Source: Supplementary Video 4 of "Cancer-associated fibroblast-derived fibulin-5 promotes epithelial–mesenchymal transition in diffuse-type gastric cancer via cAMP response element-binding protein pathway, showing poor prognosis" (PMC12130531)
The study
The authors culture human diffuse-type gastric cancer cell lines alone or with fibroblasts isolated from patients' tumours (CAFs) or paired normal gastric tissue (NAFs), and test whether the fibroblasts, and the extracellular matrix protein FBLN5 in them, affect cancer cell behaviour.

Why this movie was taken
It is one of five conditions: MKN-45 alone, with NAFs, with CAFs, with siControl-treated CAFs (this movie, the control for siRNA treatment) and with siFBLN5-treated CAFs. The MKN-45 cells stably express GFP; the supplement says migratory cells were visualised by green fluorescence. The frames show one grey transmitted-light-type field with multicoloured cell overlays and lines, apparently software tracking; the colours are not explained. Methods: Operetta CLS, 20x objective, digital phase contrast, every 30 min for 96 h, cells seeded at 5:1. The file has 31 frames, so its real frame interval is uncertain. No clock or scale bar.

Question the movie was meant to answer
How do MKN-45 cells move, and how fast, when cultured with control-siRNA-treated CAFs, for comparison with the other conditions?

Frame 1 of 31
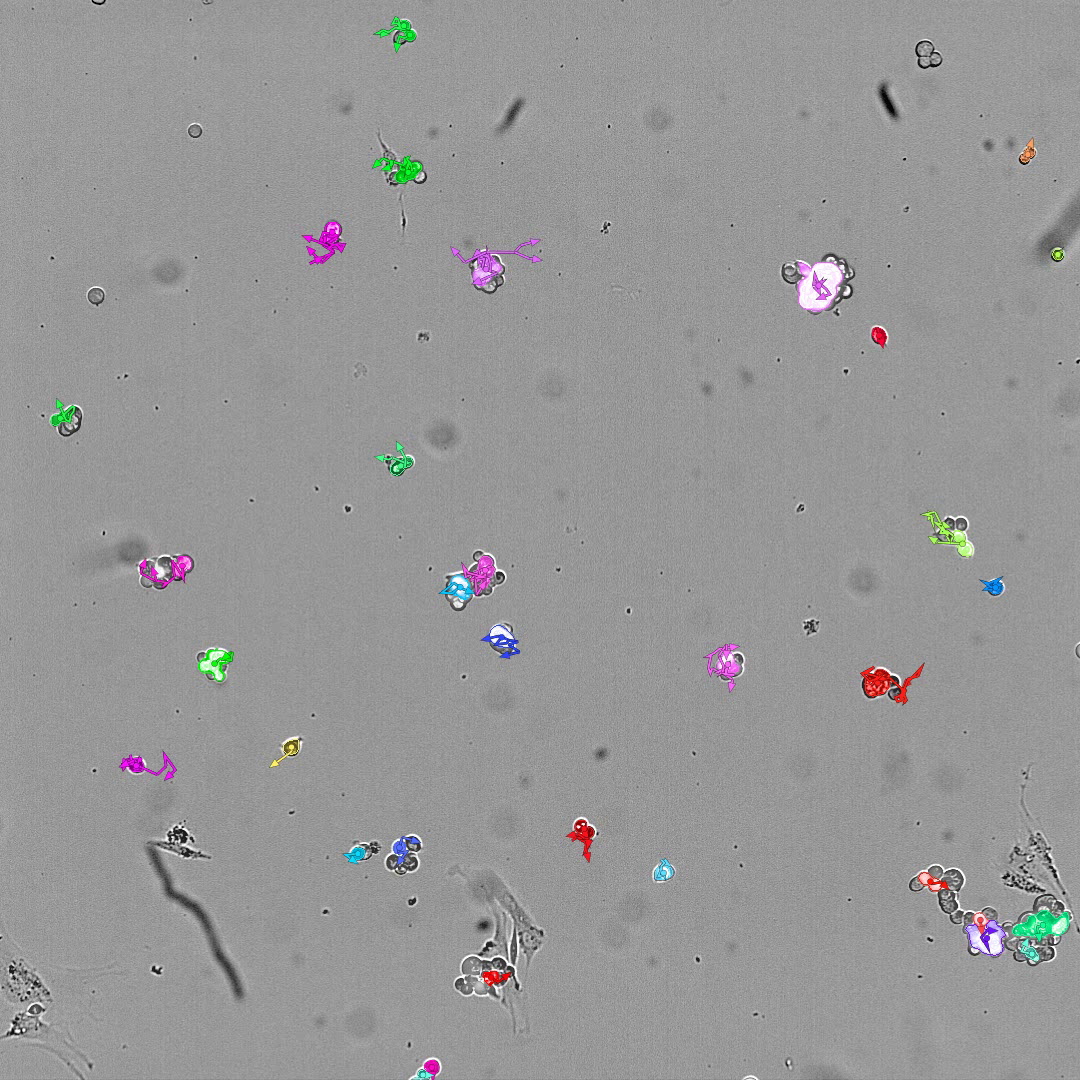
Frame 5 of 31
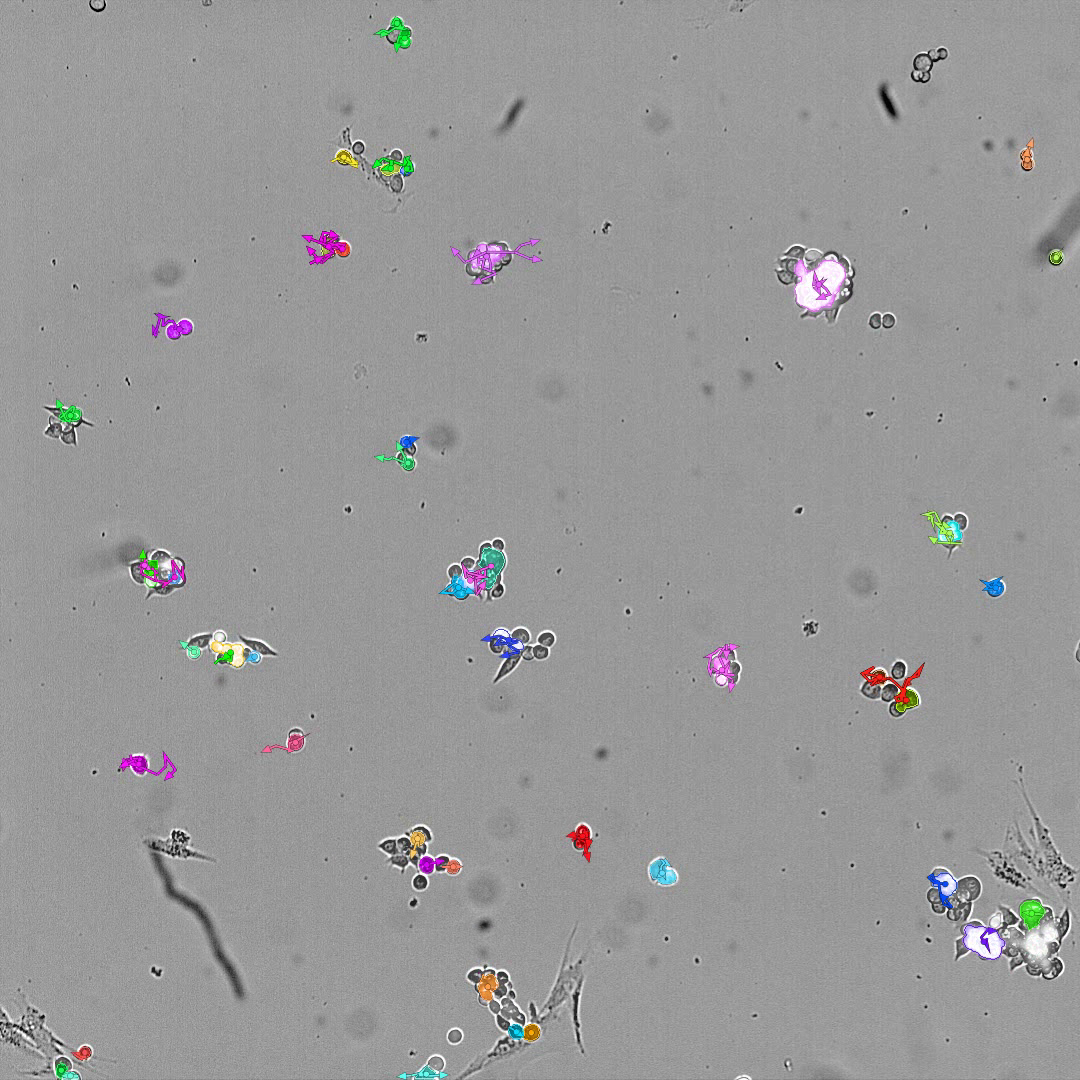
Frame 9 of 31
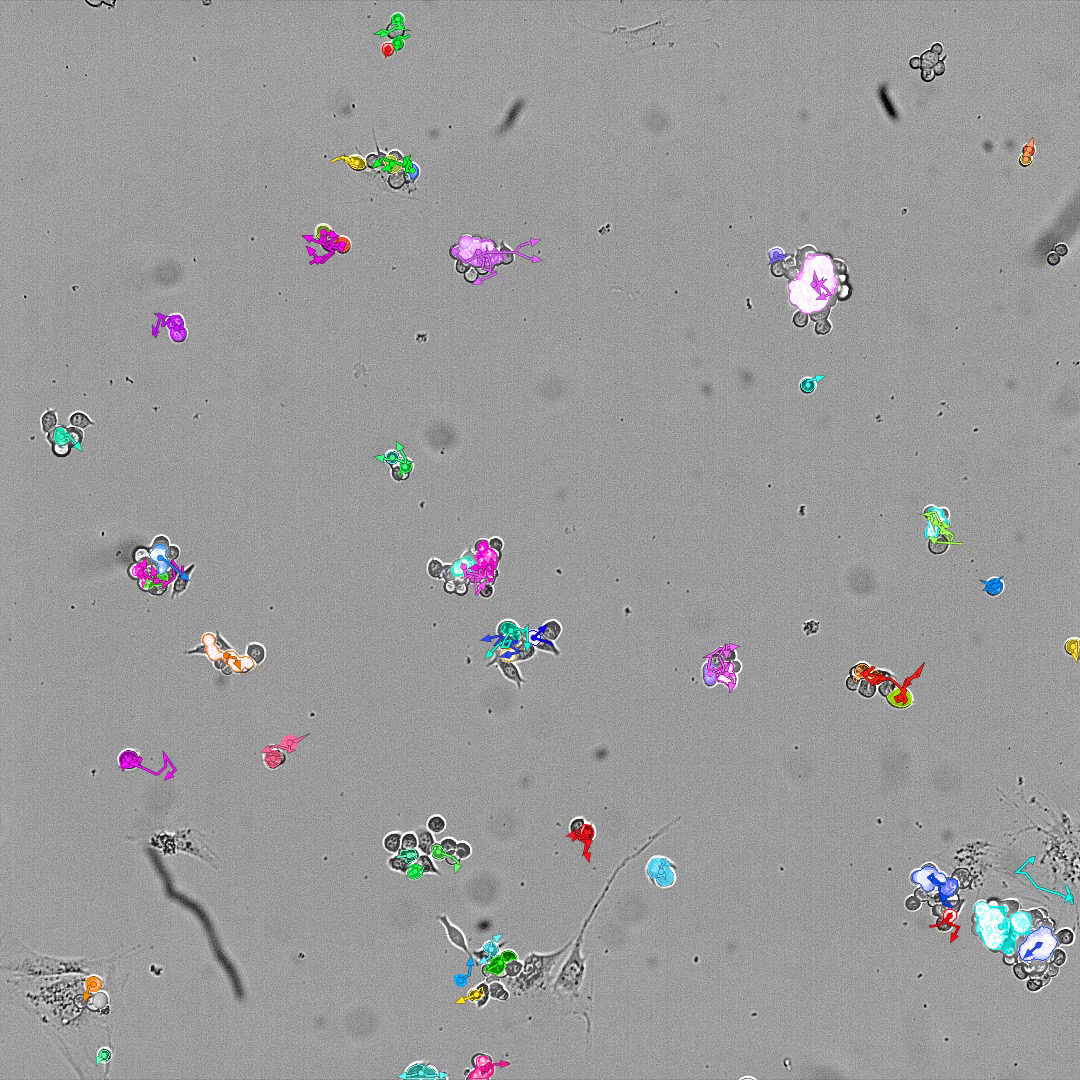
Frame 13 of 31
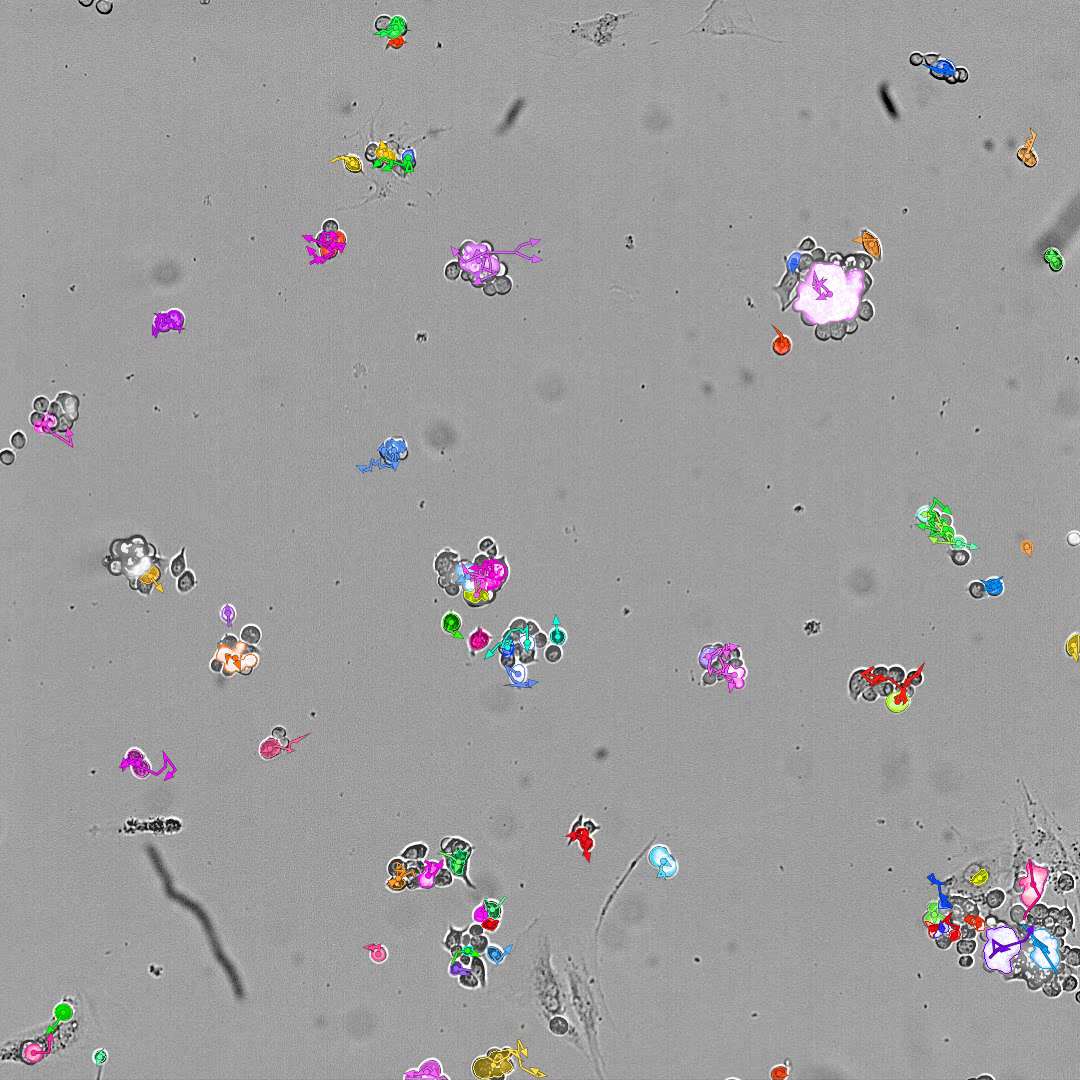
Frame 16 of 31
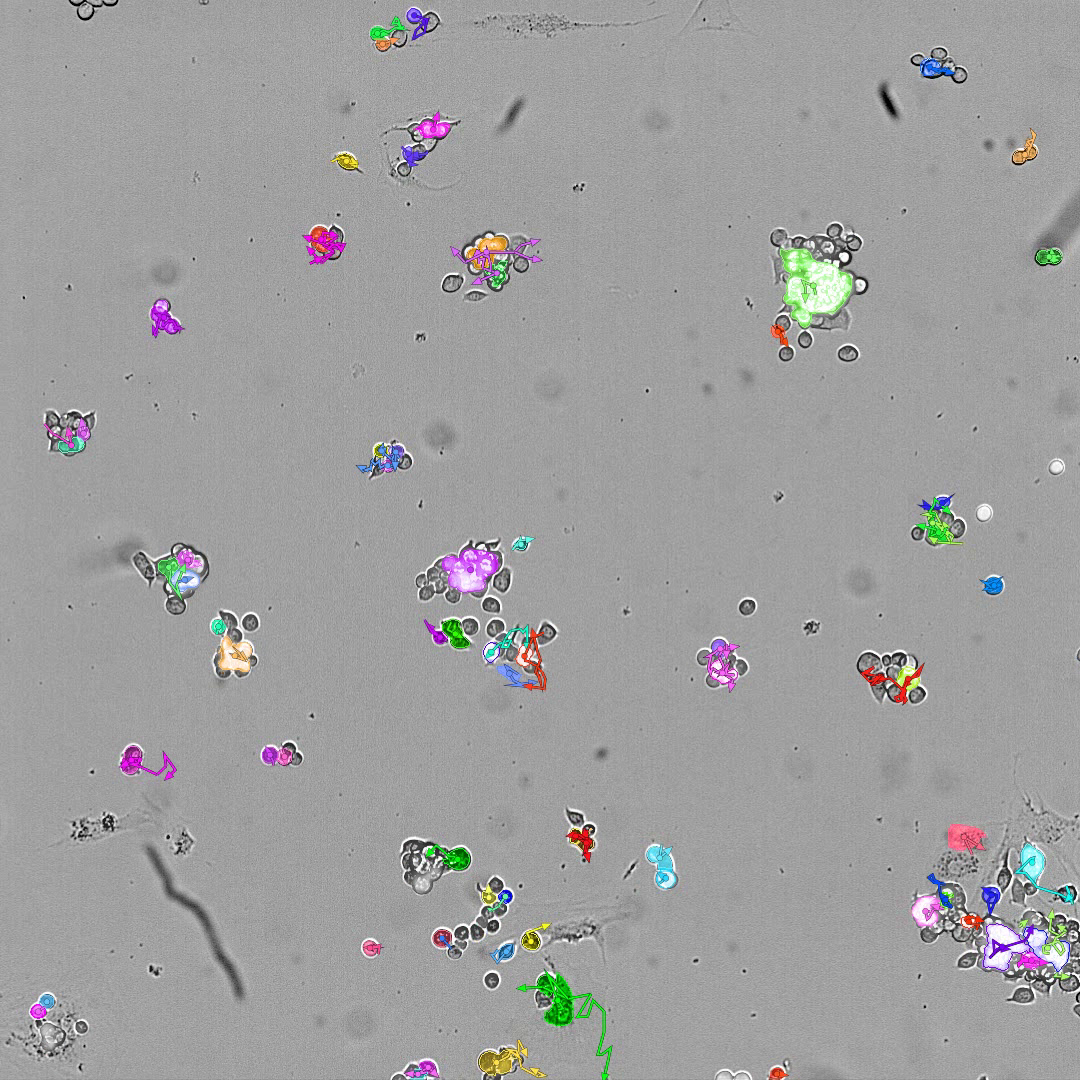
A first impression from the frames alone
Neighbouring single cells give rise to opposite colony types: one compact, one a loose column. Two isolated cells start a short distance apart in the same medium. One becomes a pair, then about four cells around frames 14-15, then a tight rosette from about frame 22 that stays in place. The other also gains cells, but by frames 26-30 they form a loose, roughly linear column of separate round or tapered cells. Cohesion after division therefore seems to differ between lineages, or between very local conditions, even though all are MKN-45. Inference: the causes could be differing adhesion states (cadherin or integrin levels), matrix left by a passing fibroblast, or fibroblast traction. Cells arriving from the lower centre could have joined the loose column, so clonality is not proven. The notes describe the pair, the immobile singles and the vanishing singles, but not this contrast between colonies.

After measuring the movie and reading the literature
Loose and tight colonies: no proven colony types
Two neighbouring groups of stomach cancer cells do end up as a tight ball and a straggling column, but they did not start with the same number of cells, and among 43 small groups followed in five movies early shape did not predict final shape, so inherited colony types are not shown.

Not testable from these files, and so open: whether either colony is clonal, whether colony type is inherited, and what causes it. What can be tested gives a mixed answer.

The endpoint contrast is real in this one pair. At equal area in frame 20 the left colony has solidity 0.85 and the right one 0.93; at frame 28 elongations are 2.51 and 1.03. Drift and the duplicate last frame do not create it.

The history given is only partly right. One founder is single; the other group already holds at least two cells in frame 1. The compact colony passes through a loose string and two separate pairs at frames 14-17 before closing up. The column keeps a touching core and appears to shed about two cells at its upper end. The single visible incomer comes from above at frames 28-29, long after the column elongated.

To ask whether shape is a lasting property, I followed 43 small growing groups in all five movies. Elongation at frames 10-14 did not predict that at 28-30 (Spearman 0.14, p = 0.38). From frames 16-20 on it did (0.43, p = 0.004): 11 of 15 elongated groups stayed elongated and 7 of 28 rounder ones became so. This goes against calling the shapes merely passing. It fits slow rearrangement of weakly moving cells and would also fit a lasting adhesion state; the movies cannot separate these. Close neighbours were discordant in 5 of 8 pairs, against 95 of 182 for distant ones, so this pair is not remarkable as a divergence.

Fibroblast contact fits badly for this pair, because the visible process lies against the compact colony, and 3 of 8 groups in MKN-45 alone are elongated. A general loosening by CAFs is not excluded: 1 of 12 solidity comparisons was below 0.05, with one field per condition.

The source paper uses the videos for mean speed and its figures opened show no colony shape. Compact and loose colonies within one cancer line are known in DU145, and loose versus aggregated gastric cancer clusters depend on E-cadherin.

I conclude that ordinary colony geometry, including unequal starts, is the most likely account (about 0.70, inferred). Distinct adhesion lineages are possible (about 0.10) but unsupported by one unequal pair.

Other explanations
1. Lasting, perhaps heritable adhesion state per lineage (about 0.10). For: late persistence, contrast at matched area. Against: no prediction from frames 10-14, founders unequal, close neighbours not clearly more discordant than others (5 of 8 against 95 of 182). Not excluded.
2. Fibroblast contact, traction or matrix (about 0.10). For: CAF solidity lower than monoculture at frame 30 (p = 0.004, uncorrected), the only one of 12 comparisons below 0.05. Against: the visible fibroblast process lies beside the COMPACT colony in frames 7-17; 3 of 8 monoculture colonies are elongated; siControl against siFBLN5 p = 0.15-0.79. Deposited matrix is invisible here and untested.
3. Assembly from unrelated cells as the main cause (about 0.07). For: at least 2 starting cells of unknown kinship; one incomer. Against: elongation already 2.0 at frame 17, before any seen arrival.
4. Overlay or segmentation artefact (about 0.03). Against: frames 26-30 of the column are almost overlay-free.

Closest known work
PMC3935944 (opened), nearest: single DU145 cells form tightly packed holoclones, mixed meroclones and loose paraclones, and meroclones give holoclones. Same: compact and loose colonies in one cancer line, type not fixed. Differs: clonally plated, other line, no fibroblasts, large colonies. Left as new: only the description in small MKN-45 groups by time-lapse.
PMC4028202 (opened): fibroblast co-culture makes BGC-823 cells sporadically spindle-like with E-cadherin loss. Differs: repeated passages, no colony tracking.
PMC5041912 (opened): gelsolin knockdown turns loosely scattered MKN28 clusters into aggregates through E-cadherin. Differs: manipulated populations.
PMC8329851 (search opening only): dense and indistinct-boundary colonies of squamous carcinoma on feeders.
PMC3149653 (search opening only): holoclones in pancreatic lines.
Six searches found no paper on this pairing in MKN-45.

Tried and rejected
- My first reading, that shapes are merely passing, was narrowed: shape persists from frames 16-20 on.
- Choice of elongation cut: at 1.5, 1.6 and 1.7 the early window never predicts the end (Fisher p = 0.11-0.46); frames 16-20 give p = 0.07, 0.0035, 0.007.
- Three duplicate traces that merged into the same object were removed (46 to 43). Two colonies that shrank back or were clipped at the last frame remain in the 43; mergers and cells left behind by the tracker are not corrected.
- Solidity across conditions: weak trend, contaminated by dirt, fibroblast and arrow outlines.
- Lower-centre incomers and fibroblast contact with the column: not seen.
- Nearest-neighbour distance per cell: not attempted, overlays hide borders.

